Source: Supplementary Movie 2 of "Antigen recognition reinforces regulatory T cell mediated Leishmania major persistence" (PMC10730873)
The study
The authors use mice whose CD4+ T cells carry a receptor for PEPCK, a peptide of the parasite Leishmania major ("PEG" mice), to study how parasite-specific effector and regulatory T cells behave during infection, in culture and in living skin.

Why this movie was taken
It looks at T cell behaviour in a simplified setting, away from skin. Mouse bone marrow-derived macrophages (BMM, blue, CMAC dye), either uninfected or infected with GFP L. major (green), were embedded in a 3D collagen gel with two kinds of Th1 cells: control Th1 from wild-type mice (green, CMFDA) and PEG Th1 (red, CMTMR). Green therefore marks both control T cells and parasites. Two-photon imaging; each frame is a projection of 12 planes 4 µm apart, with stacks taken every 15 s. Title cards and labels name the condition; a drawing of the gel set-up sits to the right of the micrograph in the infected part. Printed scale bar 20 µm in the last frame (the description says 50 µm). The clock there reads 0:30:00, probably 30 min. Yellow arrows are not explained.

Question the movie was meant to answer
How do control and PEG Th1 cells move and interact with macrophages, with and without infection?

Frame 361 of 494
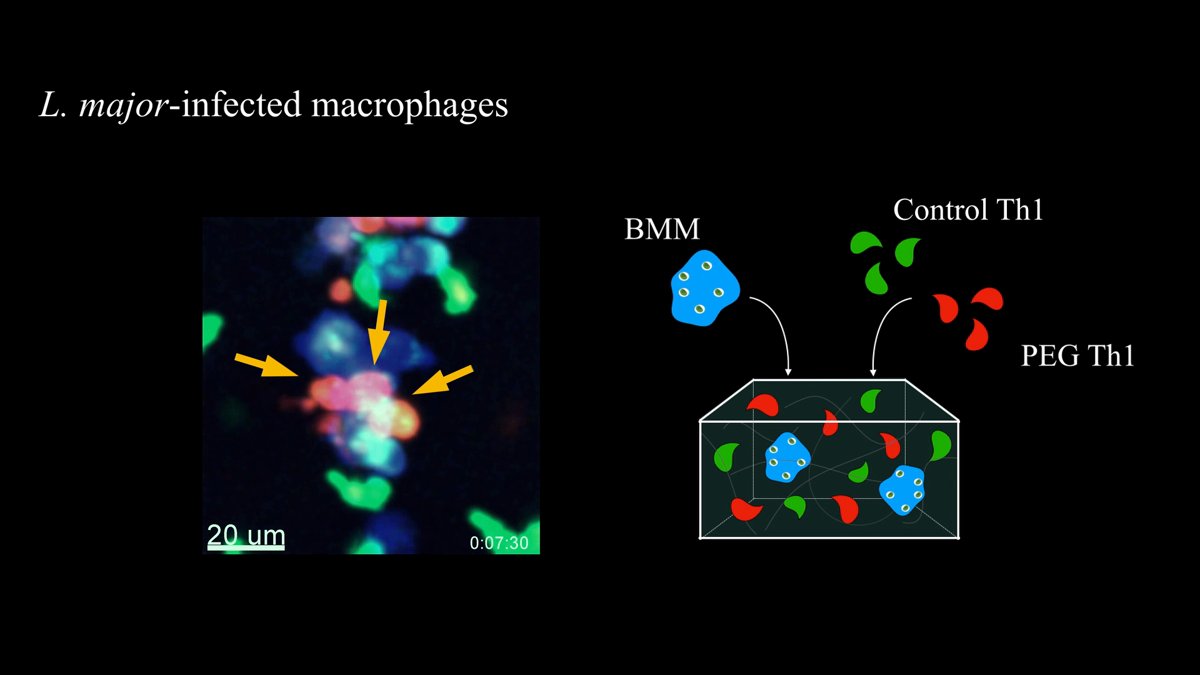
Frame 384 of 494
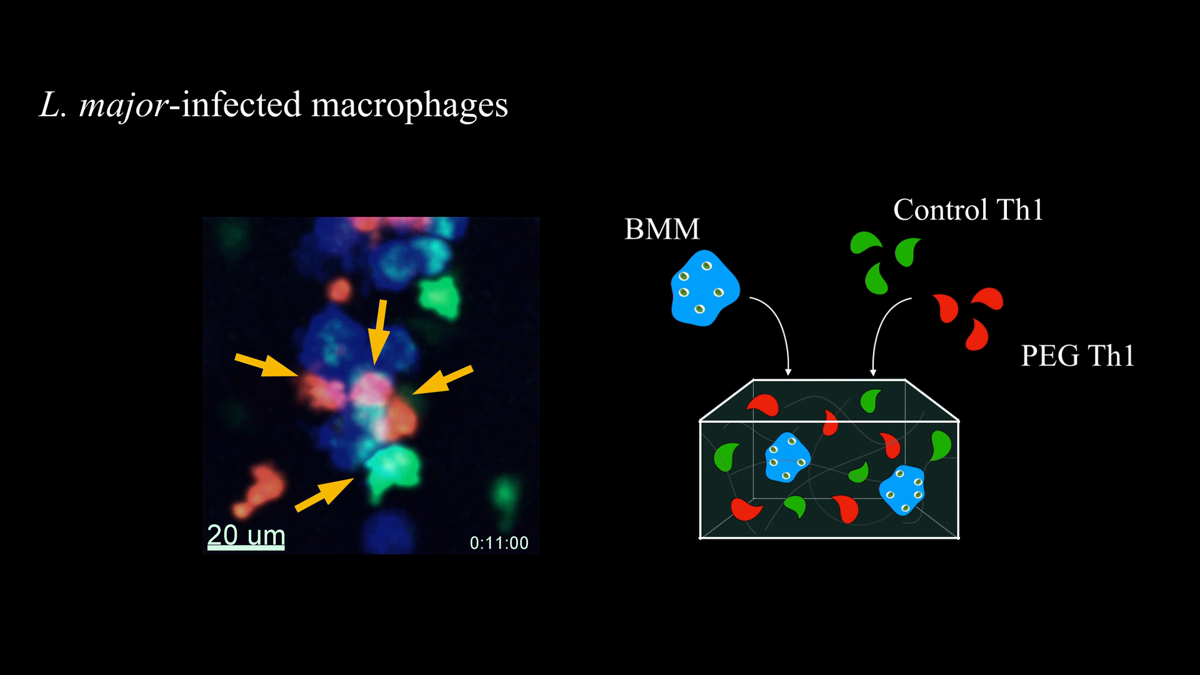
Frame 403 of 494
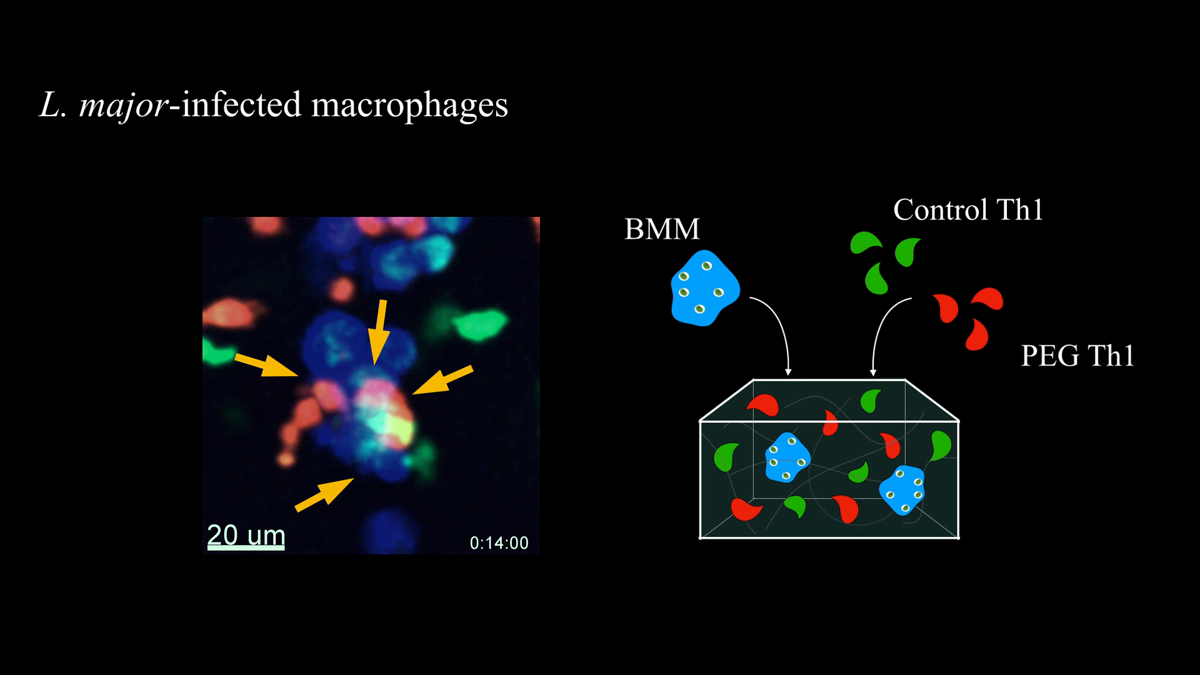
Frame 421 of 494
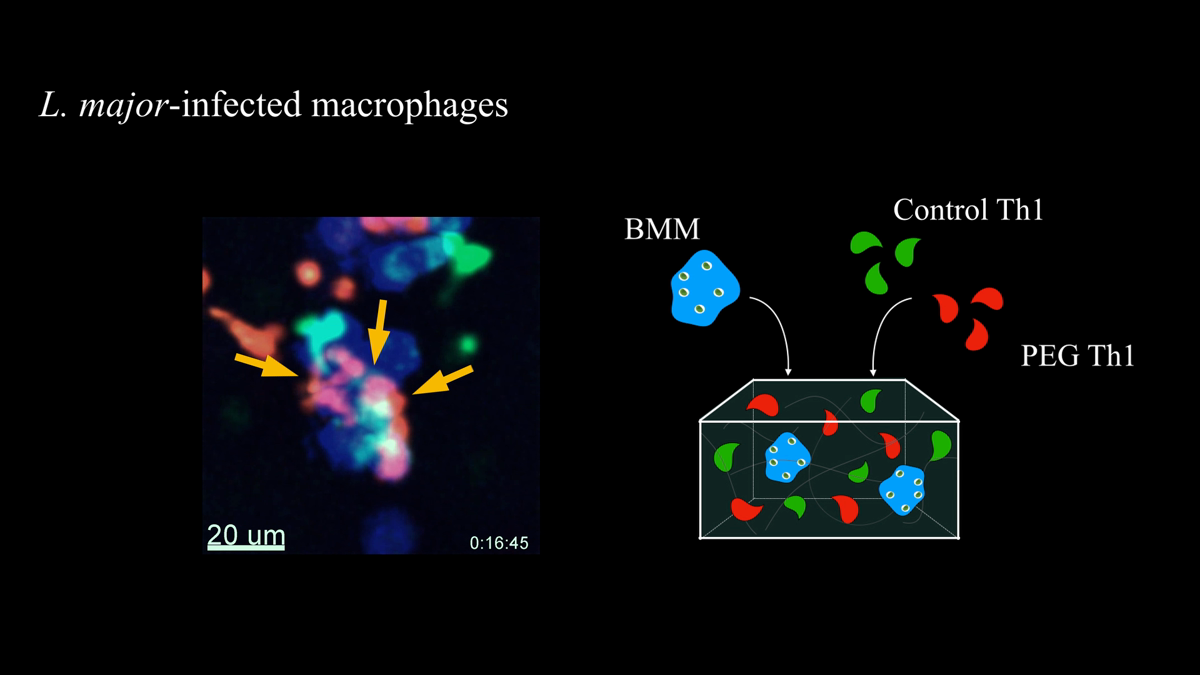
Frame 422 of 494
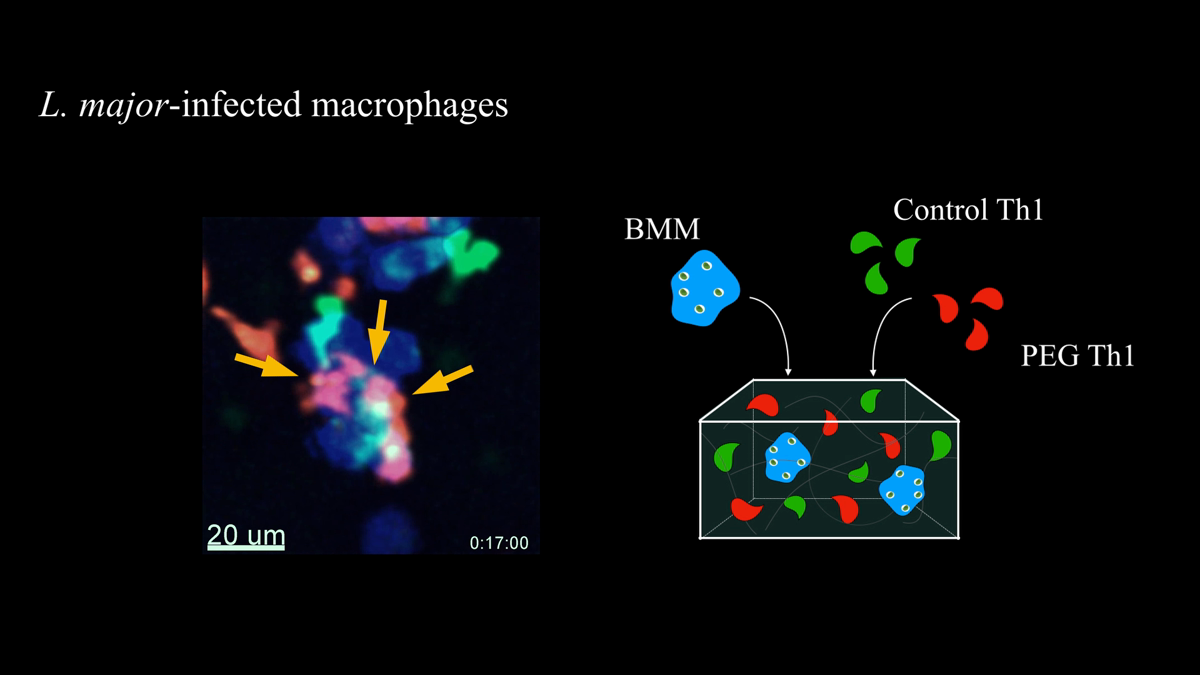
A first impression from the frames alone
Antigen-specific Th1 cells stay with the infected cluster while migrating over it and changing host. Frames show PEG signal reshaping into crescents, branches and strands and shifting about 9-13 µm over the macrophages without clearly leaving, while PEG signal in the central position persists. Known: T cells can integrate antigen signals in moving contacts (kinapses). Inference: 'prolonged contact' here may mean retention to a group of infected hosts, with one T cell serving several macrophages in turn, rather than a fixed one-to-one synapse. Cells overlap and look alike, so one moving cell and several alternating cells are hard to separate.

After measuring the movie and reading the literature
One parasite-specific T cell switches infected macrophages
In one clear case, a parasite-specific T cell crawled around one macrophage in an infected culture for about 8.5 minutes, slid directly onto its neighbour and stayed there, so at least one long stay was not a fixed pairing with one host.

What is missing comes first. Movie 2 does not show that the same PEG Th1 cells stay with the cluster or change host: 0 proven switches. The decisive tests, single-cell 3D tracks and blocking of antigen recognition, cannot be run on these projected files.

What Movie 2 does show is movement. After 19:00 a red strand in the groove below the upper macrophages shifts about 10 um left within 2 min and later about 13 um right; red on the lower flank spreads about 10 um left. The repeated frames and the 17:00-19:00 jump do not explain this, and an isolated red cell stays in place by eye. But red bodies merge and split, one is gone from the lower edge by 8:15, another arrives at about 13-15 min, and one flank body is nearly still. Moving cells and alternating cells both remain possible.

Movie 3 provides one sparse case. With control Tregs present, one PEG Th1 cell is alone on two adjacent macrophages. Over 80 stacks it touches the lower until 18:45 and the upper from 16:30, with no stack off both; it goes round to the upper one's far side and is still there at 30:00. The mask sometimes takes in red puncta of the macrophage, and contact is judged in projection, but the pictures show the cell bridging both. So 1 of 3 followable red cells in Movie 3 switched; hosts of the other 2 could not be resolved. This is against one macrophage per T cell as a universal rule, and says nothing of frequency.

Crawling does not require PEPCK recognition. One control Th1 cell crosses an uninfected macrophage in about 5 min and another passes its edge; a control Treg goes round one infected-culture macrophage and settles between the two. Antigen may lengthen the stay, as Fig. 4C suggests for PEG against control Th1 cells, although some control cells also reach its 30 min limit. That division is inference; the cause is untested.

The paper reports prolonged contacts and confined tracks. I found no mention of host switching and no rule for scoring contact per macrophage or per cluster in the passages read; its Supplementary Information and source data remain unread. In review the authors said that large clusters prevent telling the contact types apart.

The principle is known: durable interaction without a stable synapse (PMC5775504) and serial contact with neighbours in CD8 killer cells (PMC8410835). What is left is one Th1 example with L. major-infected macrophages, and a caution about reading contact time as one-to-one pairing.

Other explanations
1. Overlapping cells alternating. For: merging, splitting, one disappearance and one arrival in Movie 2. Against: the shifts progress stack by stack. About 0.4 as main cause in Movie 2; about 0.1 in Movie 3, where one red cell is alone on the pair.
2. Ordinary crawling that needs no antigen. For: 1 control Th1 cell crosses an uninfected macrophage face and leaves, about 10:00 to 15:00, and another passes its edge at about 7:30-8:15; 1 control Treg goes round the upper Movie 3 macrophage and then settles between the two, and green cells remain on the lower one to the end. So crawling, host change and even staying are seen in cells not selected for PEPCK. Against it as the whole story: longer PEG than control Th1 contacts with infection in Fig. 4C, though control cells also reach the 30 min cap there. About 0.7 that it supplies the crawling.
3. Fixed one-to-one synapse. For: the near-still body at x about 395 in Movie 2; the Movie 3 cell itself stays on the upper macrophage to the end after switching; the upper PEG-Treg-part cell hardly moves. Against as a universal rule: the 1 Movie 3 switch. Some cells are probably fixed (0.6); all cells fixed, about 0.1.
4. Drift, splice or repeats as cause: under 0.05, since the repeats and jump do not fall inside the measured shifts in a way that could make them.

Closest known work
Nearest opened: PMC5775504 (passages): T cells keep durable interactions as motile kinapses on cell-sized anti-CD3 spots; 'durable interactions do not require stable synapses'. Same principle; differs in artificial spots and mainly naive and memory human CD8 cells. 
PMC8410835 (passages): CD8 killer cells contact neighbouring targets in sequence, including one cell killing seven targets. Same serial engagement; differs in cell type and killing. 
PMC6743022 (passages): kinapse- or synapse-like motility in LCMV-infected lymph nodes depends on antigen amount; cites Gunzer 2000 (sequential T cell-dendritic cell contacts in collagen; title only, not opened). 
PMC8172142 (passages): specific T cells slow in Leishmania-infected skin and only a subset forms stable contacts. 
PMC2837408 (search result only): Kupffer cells and CD8 T cells in L. donovani granulomas. 
Left as new: one example of a PEG Th1 cell changing macrophage in L. major-infected culture.

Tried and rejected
Counting PEG cells in Movie 2 by red threshold: components merge and split. An 'always red' map as proof of a resident cell: presence is not identity. Following cells across 17:00-19:00: jump. Skin Movie 1: too coarse. Antigen as cause of crawling or switching: non-specific cells do it too. Speeds from the Movie 3 mask as evidence of arrest: inflated by puncta joining the mask. Two scripts failed (a check memory, a check index) and were redone.

